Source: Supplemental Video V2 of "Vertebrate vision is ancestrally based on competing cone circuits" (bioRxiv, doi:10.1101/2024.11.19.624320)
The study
The authors use two-photon calcium imaging, multi-colour visual stimulation, genetic ablation of cone types and behaviour tests to study how the cone types of larval zebrafish contribute to vision.

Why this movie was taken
It is an example recording from one optic tectum plane of a 7 dpf control larva (no cones ablated), immobilised and shown stimuli to one eye on a screen at its side. Neurons carry nuclear GCaMP6s (greyscale, brighter when calcium rises). The three panels show the same plane under different stimulus light, marked by coloured squares: red, green, blue and UV together (left), red, green and blue without UV (middle), UV alone (right). The icon at upper left shows the current stimulus: still or moving gratings, dark screen, bright dots on dark, bright screen, or dark dots on bright. Imaging was at 1.95 Hz; the full stimulus sequence lasts 55 s; playback is x2. No clock or scale bar is visible in the supplied frames.

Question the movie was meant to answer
Which cells change brightness with each stimulus, and does this depend on the colours in the light?

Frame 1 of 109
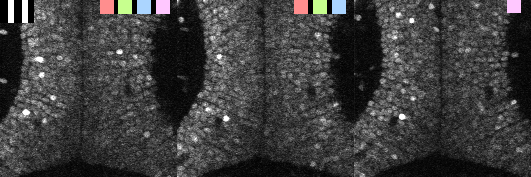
The optic tectum is the larva's main visual centre, and its two lobes flank the dark midline here. Packed neuronal cell bodies form the periventricular layer. The dark zones beside them are probably neuropil, where retinal axons meet tectal dendrites; it looks empty because GCaMP6s is confined to nuclei, so the few bright bodies within it are probably scattered interneurons. In zebrafish, red, green, blue and UV cones drive bipolar and then ganglion cells, whose axons cross to the opposite tectum. One-eye stimulation should therefore engage mainly one lobe directly. Tectal neurons then pick out motion, brightness changes or small objects, and the three light conditions test which cone inputs each response needs.

A grating has just come up, though one frame cannot show whether it moves, and the population is mostly quiet: nuclei sit at a dim baseline in all three conditions. A handful are strongly calcium-loaded, more of them in the left-hand lobe. One neuron beside a small dark gap in that lobe seems to be bright without UV and under UV alone, but weaker under full light. With no earlier frame, these cells could be spontaneously active, carrying over earlier activity through the slow sensor, or simply expressing more GCaMP6s, so they are not yet evidence of colour-dependent responses.

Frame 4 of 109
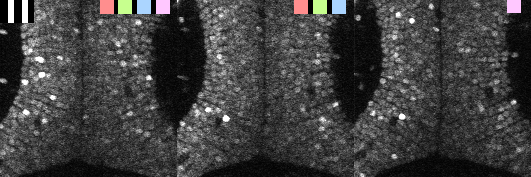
A modest set of tectal neurons in both lobes loads calcium over about 1.5 s of grating presentation, under full light and, only a little less, without UV, while most of the population stays near baseline. Under full light, a neuron at the outer edge of the left lobe and another at the outer edge of the right lobe brighten over successive frames and stay bright, and an already active left-lobe cell strengthens. About 20 neurons rise in each of these two conditions, but only a few under UV alone.

Some risers appear to be the same cells in both conditions, including one at the front of the right lobe and one at its posterior outer edge. That overlap suggests a weak response to pattern onset, which may need red, green or blue light; the icon marks no motion. Nuclear GCaMP6s lags spiking, which would fit the gradual rise.

Other cells fade, including the bright right-lobe neuron from the start, so some initial signal was probably decaying earlier activity. The neuron beside the gap stays bright without UV and under UV alone, so its brightness is not tied to this onset. Recruitment in both lobes could mean cross-tectal signalling or light reaching both eyes.

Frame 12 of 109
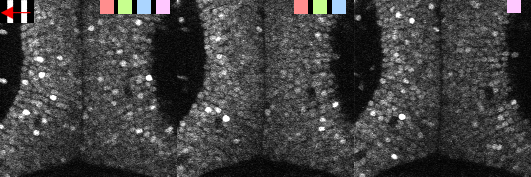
For most of this interval the grating is stationary, so the slow calcium build-up in some tectal neurons cannot be a motion response. Under full light, a neuron just behind the left-lobe gap brightens and stays bright, while the strong neuron at the right lobe's outer edge remains loaded. Their activity could be a sustained response to the pattern or ongoing spontaneous firing, smoothed by the slow nuclear sensor.

Under UV alone, about a dozen neurons, mostly in the posterior left lobe, brighten together over 1 to 2 s, starting about 2 s into the grating. The same cells hardly change in the other two conditions. This late, grouped rise could be a slow UV response to the pattern or a spontaneous assembly event. Without UV, only scattered cells strengthen during the static phase.

The motion arrow then appears, about 0.5 s before the current frame. Several right-lobe nuclei under full light and without UV are now modestly brighter, probably the first motion-driven neurons. One nearer the midline under full light had already begun rising before the arrow, so not all of this recruitment is motion-driven. Sensor lag makes it too early to infer colour dependence.

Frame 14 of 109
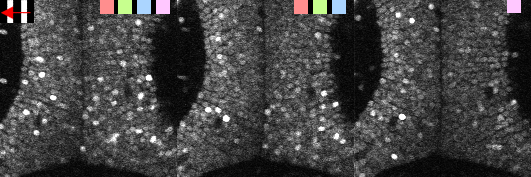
Grating motion now recruits a group of neurons in the back half of the right lobe, under full light and without UV. Most of the jump occurs within one imaging interval (about 0.5 s), then largely holds, unlike the slow build-up during the static grating. The left lobe barely changes, which argues against general arousal and suggests that the right lobe receives the stimulated eye's crossed retinal input.

Most responders appear to be the same cells in both conditions: a neuron beside the right-lobe gap, another at the posterior outer edge, and a posterior cluster. Full light recruits a few more cells toward the midline, but a single displayed response cannot attribute this to UV input. Under UV alone, the corresponding region stays near baseline.

Red, green or blue cone input therefore seems sufficient for this early response. In other work, larval optomotor behaviour is reported to use red and green cones, and larvae without red-cone signals still follow black-and-white gratings [PMC7332105]; this comparison cannot separate the three cone types. A weaker UV stimulus or a slower response remains possible, and direction preference is still untested.

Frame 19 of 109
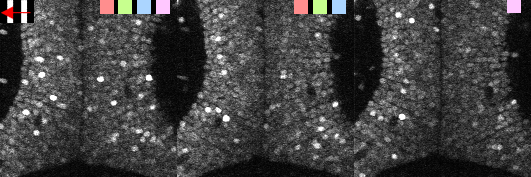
The motion response is changing composition: many right-lobe neurons recruited at onset lose calcium over about 2.5 s although the grating is still marked as moving, so the earlier "largely holds" applies only briefly. Under full light, the neuron beside the gap, the posterior cluster and several cells toward the midline fade. Nuclear GCaMP6s clears slowly, so their firing probably dropped soon after onset, through adaptation, inhibition or a preference for motion onset.

Other neurons do the opposite. Two in the middle of that lobe climb and stay bright, and a few posterior ones emerge or persist, perhaps through sustained firing or slower integration.

Without UV, the gap-side neuron also fades, several posterior cells stay active, and what is probably one of the two climbing cells rises later and more weakly. Shared timing across conditions supports a stimulus-driven response. Under UV alone, the right lobe shows only faint posterior activity. Scattered left-lobe cells brighten without UV and under UV alone, without group recruitment, so these may be spontaneous.

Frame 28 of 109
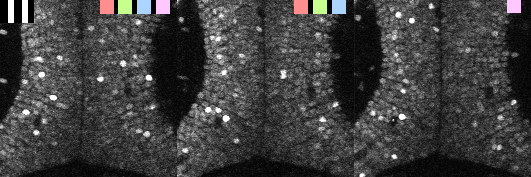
The right-lobe motion group finishes its decline as motion stops: the direction arrow disappears early in the interval and the grating stays up. Under full light and without UV, most of the posterior cluster fades to near baseline over the next 2 to 4 s, with no group burst at motion offset. The fall continues smoothly from the one that began during motion, so the offset itself adds no visible step. Firing in most of these cells had probably already dropped, and slow clearing of nuclear GCaMP6s carries the signal down. Because the pattern remains, its presence alone does not sustain them.

The two climbing neurons now separate. Under full light the more posterior one held its signal until motion ended and then returns almost to baseline, as expected if motion drove it. The one nearer the midline stays loaded, and its likely counterpart without UV keeps brightening, so its activity is not simply locked to motion.

Two other right-lobe cells under full light, one posterior and one further forward, strengthen late, perhaps spontaneously or responding to the stationary pattern. Under UV alone, no group response appears in the right lobe even with this extra time, making a merely delayed motion response less likely.

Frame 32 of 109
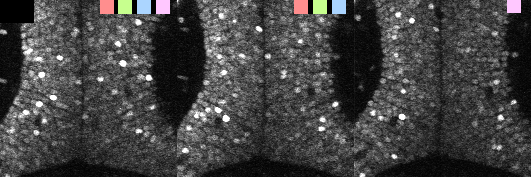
The screen going dark recruits tectal neurons in both lobes, the first strong bilateral response. The grating vanishes one imaging interval before the current frame, and under full light most new activity appears in that last step: neurons along the outer edge of the left lobe, another farther back, and several in the front half of the right lobe. Without UV, neurons near the front of the left lobe, a posterior left-lobe group and several right-lobe cells also brighten. This timing fits an OFF response, probably relayed by OFF bipolar and ganglion cells. In larval zebrafish retinal axons reach only the opposite tectum, but commissural neurons link the two lobes [PMC6884480]. The left-lobe share could therefore come from intertectal signalling, stray light reaching the other eye or an arousal signal.

Under UV alone, only a few cells brighten so far, spread over both lobes, so UV dimming may carry a weak signal. Meanwhile, the persistent near-midline neuron under full light and its likely counterpart without UV fade, starting before darkness, so dimming did not trigger their decline.

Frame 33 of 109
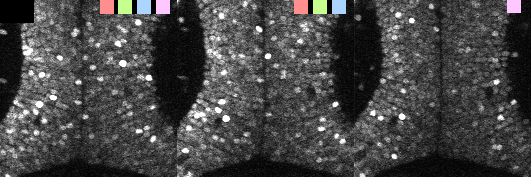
The dark response spreads widely through the tectum within about 0.5 s, as more neurons load calcium together under full light. In the left lobe, cells around and behind the gap and along the outer edge brighten, as do several near the midline; in the right lobe, a posterior neuron and others scattered further forward join. Several of these cells were dim a frame earlier, so they probably respond later or reach visible nuclear calcium more slowly, perhaps through recurrent tectal circuits.

Without UV, recruitment spreads almost as far: the left lobe's outer posterior region, a cell beside the midline and posterior right-lobe neurons brighten. Red, green or blue dimming therefore seems sufficient. Strong left-lobe involvement again differs from the motion response, but crossed signalling, stray light and arousal remain possible.

Under UV alone, a much smaller group now joins, mainly in the posterior left lobe near the gap, with a few right-lobe cells. It is about a quarter the size of the others, but it rises at the same step, so UV dimming probably carries a weak OFF signal of its own.

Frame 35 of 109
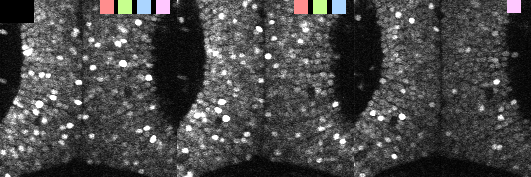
The dark response moves from recruitment to a sustained phase, and the active population changes while the screen stays dark. Under full light, a second set of neurons loads calcium mostly within one imaging interval, then largely holds: left-lobe cells beside the midline and in its posterior inner part, one just across the midline, and several in the front of the right lobe. Meanwhile, some early responders in the outer posterior left lobe fade, so this is not one uniform rise smoothed by the slow sensor. Conduction from the neuropil is far too fast to explain the lag; later or prolonged firing through recurrent circuits probably contributes.

Without UV, front right-lobe and posterior left-lobe cells also strengthen, and most of the recruited neurons appear to be the same ones as under full light, again suggesting that UV dimming is not required. Under UV alone, the small posterior left-lobe group grows a little and holds, with only scattered cells elsewhere, so its dark response is weaker but not absent.

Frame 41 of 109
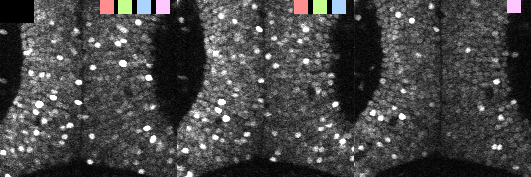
The dark response decays slowly but unevenly: many tectal neurons lose calcium while a bright subset stays loaded through about 3 s of continued darkness. Under full light, cells along the outer edge of the left lobe fade step by step, whereas several posterior left-lobe neurons, two beside the midline and several in the front of the right lobe remain bright. Without UV, part of the outer posterior left-lobe group also fades while nearby inner cells persist. The fading cells probably signal mainly the transition to dark. The others may keep firing, although strong calcium loads clear slowly from nuclei and could prolong the signal.

A few neurons still join late. One at the posterior end of the right lobe, beside the midline, brightens both under full light and, apparently, without UV, hinting at a repeatable delayed response. Under UV alone, a front right-lobe neuron climbs gradually but without a group, so it may be spontaneous.

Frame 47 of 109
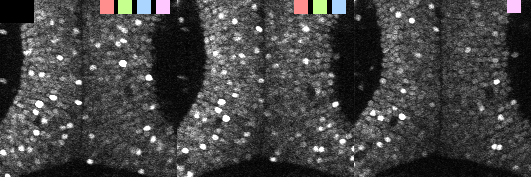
The tectum settles further in continued darkness: most dark-recruited neurons keep losing calcium over about 3 s, with no new group response. Under full light, several cells at the front of the right lobe and in the posterior left lobe dim, while one front right-lobe neuron, two left-lobe cells beside the midline and others near the gap hold their signal. Without UV, several near-midline cells also fade. Because neighbours decay at different rates under the same sensor, the persistent cells probably keep firing, though unequal calcium loads or expression could contribute. The late neuron at the posterior right-lobe midline stays bright in both conditions, consistent with a sustained response.

A few cells still climb. Without UV, an adjacent posterior right-lobe pair brightens steadily. What appears to be one of the same cells also creeps up under full light, and it is already bright under UV alone. A slow climb in two conditions hints at a delayed dark response, although its early brightness under UV alone does not fit that simply. Under UV alone, the front right-lobe climber dims again while one left-lobe cell brightens, without group recruitment.

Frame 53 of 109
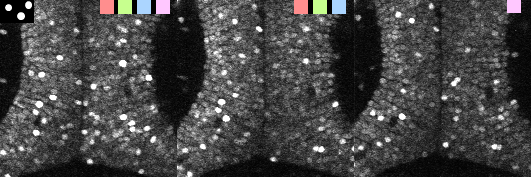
Bright dots on the dark screen now recruit a group of neurons in the back half of the right lobe, and this time the response appears with UV light. Under full light, two neurons brighten about 0.5 s after the dots appear, and many neighbours join in the next imaging interval. Under UV alone, a smaller right-lobe set rises at the same step: a pair in mid-lobe, a cell beside the midline and fainter posterior ones. Without UV there is no comparable recruitment, and leftover dark-response activity keeps declining.

UV cone input therefore seems sufficient, and probably important, for this early response, the reverse of grating motion. The UV stimulus clearly reaches the tectum, so the missing UV motion response is unlikely to reflect ineffective light. In other zebrafish work, UV cones support prey capture of small, UV-bright targets. These neurons could signal small objects or simply local brightening. The left lobe joins little, again supporting crossed input to the right lobe.

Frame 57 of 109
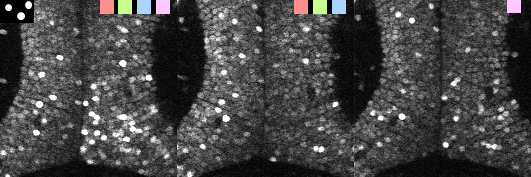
The bright-dot response builds in the right lobe over about 2 s, unlike the motion response, which was already fading by then. Under full light, most new neurons load calcium in the first step, including several beside the midline and in the posterior cluster, and largely hold. Others climb more slowly: one near the midline strengthens stepwise, and one within the cluster becomes bright only after about 1.5 s. Slow nuclear GCaMP6s explains part of this, but the staggered timing suggests ongoing firing, or dots reaching different receptive fields if they move. Two outer posterior cells fade, so the response is not uniform.

Under UV alone, gap-side, outer-edge and posterior right-lobe neurons strengthen modestly, while the mid-lobe pair weakens. Without UV there is still no group response, making a mere delay less likely. Full light recruits far more cells than UV alone, so the other cones may amplify UV-dependent drive, though trial variability could contribute. The left lobe still does not join, and some of its dark-response signal keeps decaying.

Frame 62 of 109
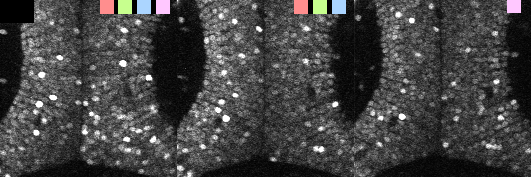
The right lobe sustains its bright-dot response for almost the whole presentation and winds down only when the dots go. Under full light, about three-quarters of the recruited neurons keep most of their signal until the last dot frames. A minority, mainly in the posterior cluster, had already begun losing calcium 1 to 1.5 s earlier, through adaptation, inhibition or dots leaving their receptive fields. The group falls more clearly in the last interval, once the screen is dark. This persistence contrasts with the motion response, which faded while the grating still moved, so the dots probably keep driving firing. One neuron in the outer posterior right lobe strengthens late and stays bright into darkness, perhaps a delayed response.

Under UV alone, one of the mid-lobe pair weakens early, but most of the smaller group also holds until the dots disappear, and a gap-side neuron remains bright. Without UV there is still no group response, which supports UV dependence across the whole dot presentation.

Dot removal has not triggered the bilateral recruitment seen when the grating vanished, perhaps because far less light disappears, though only about 0.5 s has passed. The persistent left-lobe neurons hardly change.

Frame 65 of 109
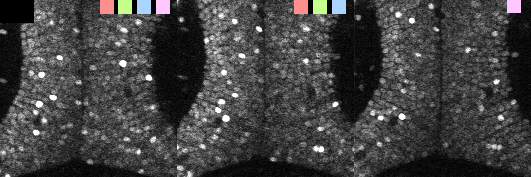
The bright-dot response keeps shutting down in darkness, as the right-lobe neurons recruited under full light clear calcium over about 1.5 s. Cells beside the midline and a patch in mid-lobe lose much of their signal early and are near baseline by the end, while several posterior neurons decline more gradually. Because the sensor is the same, the difference probably reflects unequal calcium loads or when each cell stopped firing. The outer posterior neuron noted earlier dims only a little, and another near the back of the lobe brightens modestly, perhaps a delayed response.

Under UV alone, the posterior cell beside the midline also fades, while the gap-side neuron persists. Without UV, there is little to decay and the bright posterior pair simply stays on.

Dot removal still recruits no group in either lobe, although the grating's disappearance did so within about a second. A merely late OFF response is now less likely, so OFF recruitment probably depends on how much light is lost.

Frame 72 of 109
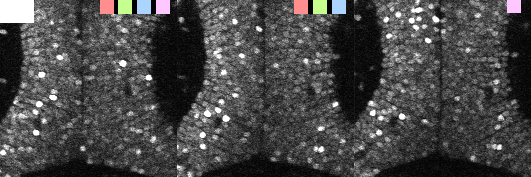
Full-screen brightening now triggers an ON response in both lobes, weaker and more scattered than the dark response. While the screen was still dark, the right lobe's bright-dot signal cleared further with no late OFF recruitment. The bright screen appears one imaging interval before the current frame; by the current frame, outer posterior left-lobe neurons brighten in all three conditions, so UV input appears sufficient but not required. Under full light and UV alone, scattered right-lobe neurons rise at the same step, and some appear to be the same cells across conditions; without UV fewer join. As the left lobe should receive no direct input from the stimulated eye, stray light, cross-tectal signalling or arousal could explain its share. A few left-lobe responders also rose at darkening, so they may report large light changes of either sign.

Under UV alone, a compact group at the front of the left lobe, beside the midline, starts brightening as the light appears, ahead of the other ON neurons, and is strongly loaded an interval later. It has no counterpart in the other conditions. This could be a UV response that other cones suppress, but in other zebrafish work tectal assemblies also fire spontaneously [PMC8075578], so this one event cannot decide.

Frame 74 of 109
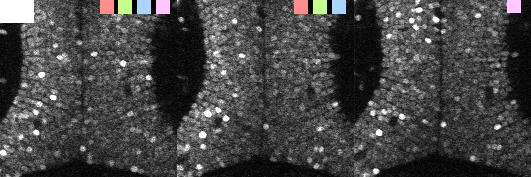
Steady brightness starts to shut down the neurons that darkness had kept active. Left-lobe cells around the gap and several front right-lobe cells, loaded since the screen went dark and through the dots, begin losing calcium within about 1 s of the light. They fall far faster now than during the dark period, so light probably switches off a sustained dark signal rather than exposing an ON response that adapts. The posterior right-lobe bright pair fades too, in all three conditions, as expected if light suppresses it.

The true ON neurons peak over the same second in both lobes and some already decline. Without UV, one behind the gap strengthens and holds while others stay bright, and a similarly placed cell under UV alone does the same. Probably the same posterior neuron beside the midline lights up without UV and, more strongly, under UV alone, but not under full light, suggesting a delayed ON response in part of the population.

Under UV alone, the front left-lobe assembly gains no members and begins to dim, consistent with one brief burst, either evoked or spontaneous.

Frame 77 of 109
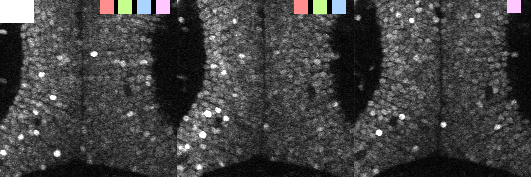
Over about 1.5 s of steady brightness the dark-driven neurons keep shutting down and the ON response narrows, with no new group recruited in either lobe. Under full light and without UV, cells that had stayed loaded through darkness, in both lobes, are now much dimmer, although a few around the gap still hold. Their fall and the decay of the ON neurons overlap in time, so dimming here has two causes.

Among the ON neurons, most signal has gone under full light and UV alone, while without UV a bright outer posterior left-lobe set keeps about three-quarters of its response. Sustained activity there does not need UV; fuller persistence in so few cells is weak evidence for UV suppression.

Under UV alone, most of the front left-lobe assembly dims step by step. This supports one brief synchronous burst with slow nuclear clearance, but not whether UV or spontaneous activity started it. The posterior midline neuron fades without UV yet stays bright under UV alone, so its delayed response may depend partly on stimulus colour.

Under full light, one inner posterior left-lobe neuron climbs from near baseline to strong brightness within about 1.5 s, and a right-lobe neuron near the midline stays strongly loaded. A farther-out neighbour that had been bright in the dark fades. The two late climbers could be spontaneous or delayed ON responses.

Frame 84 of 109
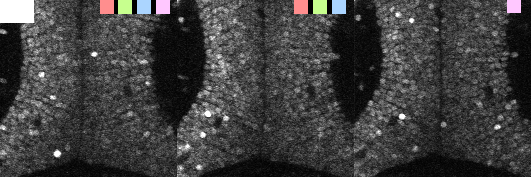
The last dark-driven and ON activity drains away during about 3.5 s of steady brightness, with no new group recruited in either lobe, so most of the tectum has stopped reporting the light level itself. Under full light, left-lobe neurons around the gap that had been loaded since darkness fall close to baseline, while the inner posterior neuron that climbed late stays strongly loaded. Without UV, dark-driven cells fade as well, including one at the gap's front edge and others further forward. The ON set also declines, but one just outside the gap holds. Its apparent advantage without UV was therefore partly a slower decline.

Under UV alone, the posterior midline neuron now fades too. Its longer signal could simply reflect a larger calcium load, which weakens my suggestion of colour dependence. The gap-side left-lobe neuron remains bright there and nearly as bright without UV, as it was at the start. Under full light the same neuron has lost about half its signal since the screen brightened. It is probably tonically active and partly suppressed by steady light, so its persistence is poor evidence for sustained ON firing.

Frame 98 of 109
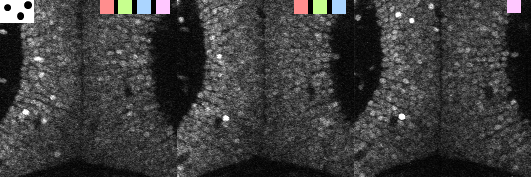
Dark dots on the bright screen recruit no group of tectal neurons in any light condition, even after roughly 4 s. Bright dots had engaged the posterior right lobe within about a second under full light and UV alone, so this plane apparently favours small bright targets. Differences in contrast or position between the two dot stimuli could also explain the gap.

Meanwhile the ON response drains away: without UV, the bright left-lobe neurons around and behind the gap fade to near baseline, mostly before or just after the dots appear. Under full light, the inner posterior left-lobe neuron dims too. A neuron outside the gap and another near the lobe's outer edge, both under full light, start brightening before the dots and keep rising, so dots did not trigger them.

The gap-side neuron recovers gradually, under full light and without UV, also starting before the dots. Because it had dimmed in both conditions after the screen brightened, this looks like slow recovery from light suppression rather than a dot response or a random fluctuation.

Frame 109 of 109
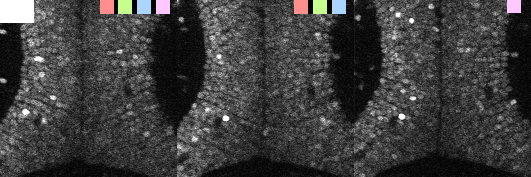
The tectum ends the sequence near baseline: removing the dark dots recruits no large neuronal group in either lobe, even after about 4 s of plain bright screen. Losing the dots adds a little light locally, yet most ON neurons stay quiet. This matches the silence after bright-dot removal, so the ON and OFF groups probably need a large change in light.

Small, late events do occur. Without UV, a front right-lobe neuron brightens soon after the dots go and then weakens, and about 3 s after removal a posterior left-lobe neuron jumps within one interval, with a few neighbours rising weakly. Under UV alone, a left-lobe neuron ahead of the gap strengthens in two steps; under full light, one right-lobe cell that was bright in frame 1 brightens again. The gap-side neuron is bright again in all three conditions.

In each condition this last frame resembles frame 1 almost as closely as two neighbouring frames resemble each other, even in cells that rose only in the last few seconds. Frame 1 therefore probably continues a bright-screen period, in a sequence that wraps or averages repeats, and some late activity may recur with each cycle.

Across the sequence, grating motion engaged the right lobe without UV, while bright dots did so only with UV, suggesting different cone inputs for the two responses.

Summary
Cones drive bipolar and ganglion cells, whose axons cross to the opposite tectum; nuclear GCaMP6s reports the resulting tectal activity with a lag. Grating onset (from 0 s) weakly engaged about 20 scattered neurons under full light and without UV; under UV alone a small, mainly posterior left-lobe group rose later. Grating motion (about 5–10 s) quickly recruited posterior right-lobe neurons under full light and without UV; many faded before motion stopped. Darkness (from about 15 s) recruited both lobes within a second, then activity narrowed to a subset that persisted through the dark period. Bright dots (about 26–31 s) recruited the right lobe, mainly its posterior half, under full light and, more weakly, UV alone, and most of these cells held until the dots went. Screen brightening (about 36 s) gave a weaker, scattered ON response in both lobes and shut down the neurons darkness had kept active. Dark dots (about 46–51 s) recruited no group, and the tectum finished near baseline. The right lobe therefore handled motion and bright dots, probably through crossed input, while large light changes engaged the left lobe too. Times are calculated from frame number.

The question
Partly answered. About 30 right-lobe neurons responded to motion with red, green and blue light, with or without UV, but almost none to UV alone (frames 12–19). Bright dots recruited about 50 cells in that lobe under full light, about 20 under UV alone and almost none without UV (53–62). Darkening recruited 80–95 cells, largely the same ones, with or without UV in the mixture, and about 20, mainly posterior left-lobe, under UV alone (32–47). Brightening recruited cells in every condition, fewest without UV (72–77); dark dots recruited no group (98). Response therefore depends on both stimulus and colour. One displayed sequence per condition cannot measure reliability or rule out intensity differences, and red, green and blue were never separated. Direct cone dependence needs the ablations.

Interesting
1. Frame 109 leads into frame 1 almost seamlessly in all three conditions, so the display probably wraps or averages successive repeats of the sequence. Several neurons bright at both ends, including the gap-side neuron under full light, dim after brightening and recover slowly in steady light. Some activity I called spontaneous may therefore be stimulus-locked. Confidence: high for the continuity, moderate for the light suppression. Test: examine individual repeats and shuffle stimulus order.

2. A compact front left-lobe group fired near screen brightening under UV alone (71–72), one interval ahead of other ON neurons, then faded together (74–77). It could be a spontaneous assembly or a UV response suppressed by other cones. Confidence: high for the burst, low for its cause. Test: repeat UV steps, record in darkness and ablate UV cones.

3. About 40% of dark-recruited neurons stayed loaded for nearly 20 s under full light and without UV, in both lobes, and lost calcium within seconds of the light returning (72–84). They may signal darkness itself, whereas motion and dot responses were nearly confined to the right lobe. Stray light, intertectal input or arousal could explain the left-lobe share. Confidence: high for the pattern, low for its route. Test: shield the other eye, cut intertectal connections and monitor tail movements.

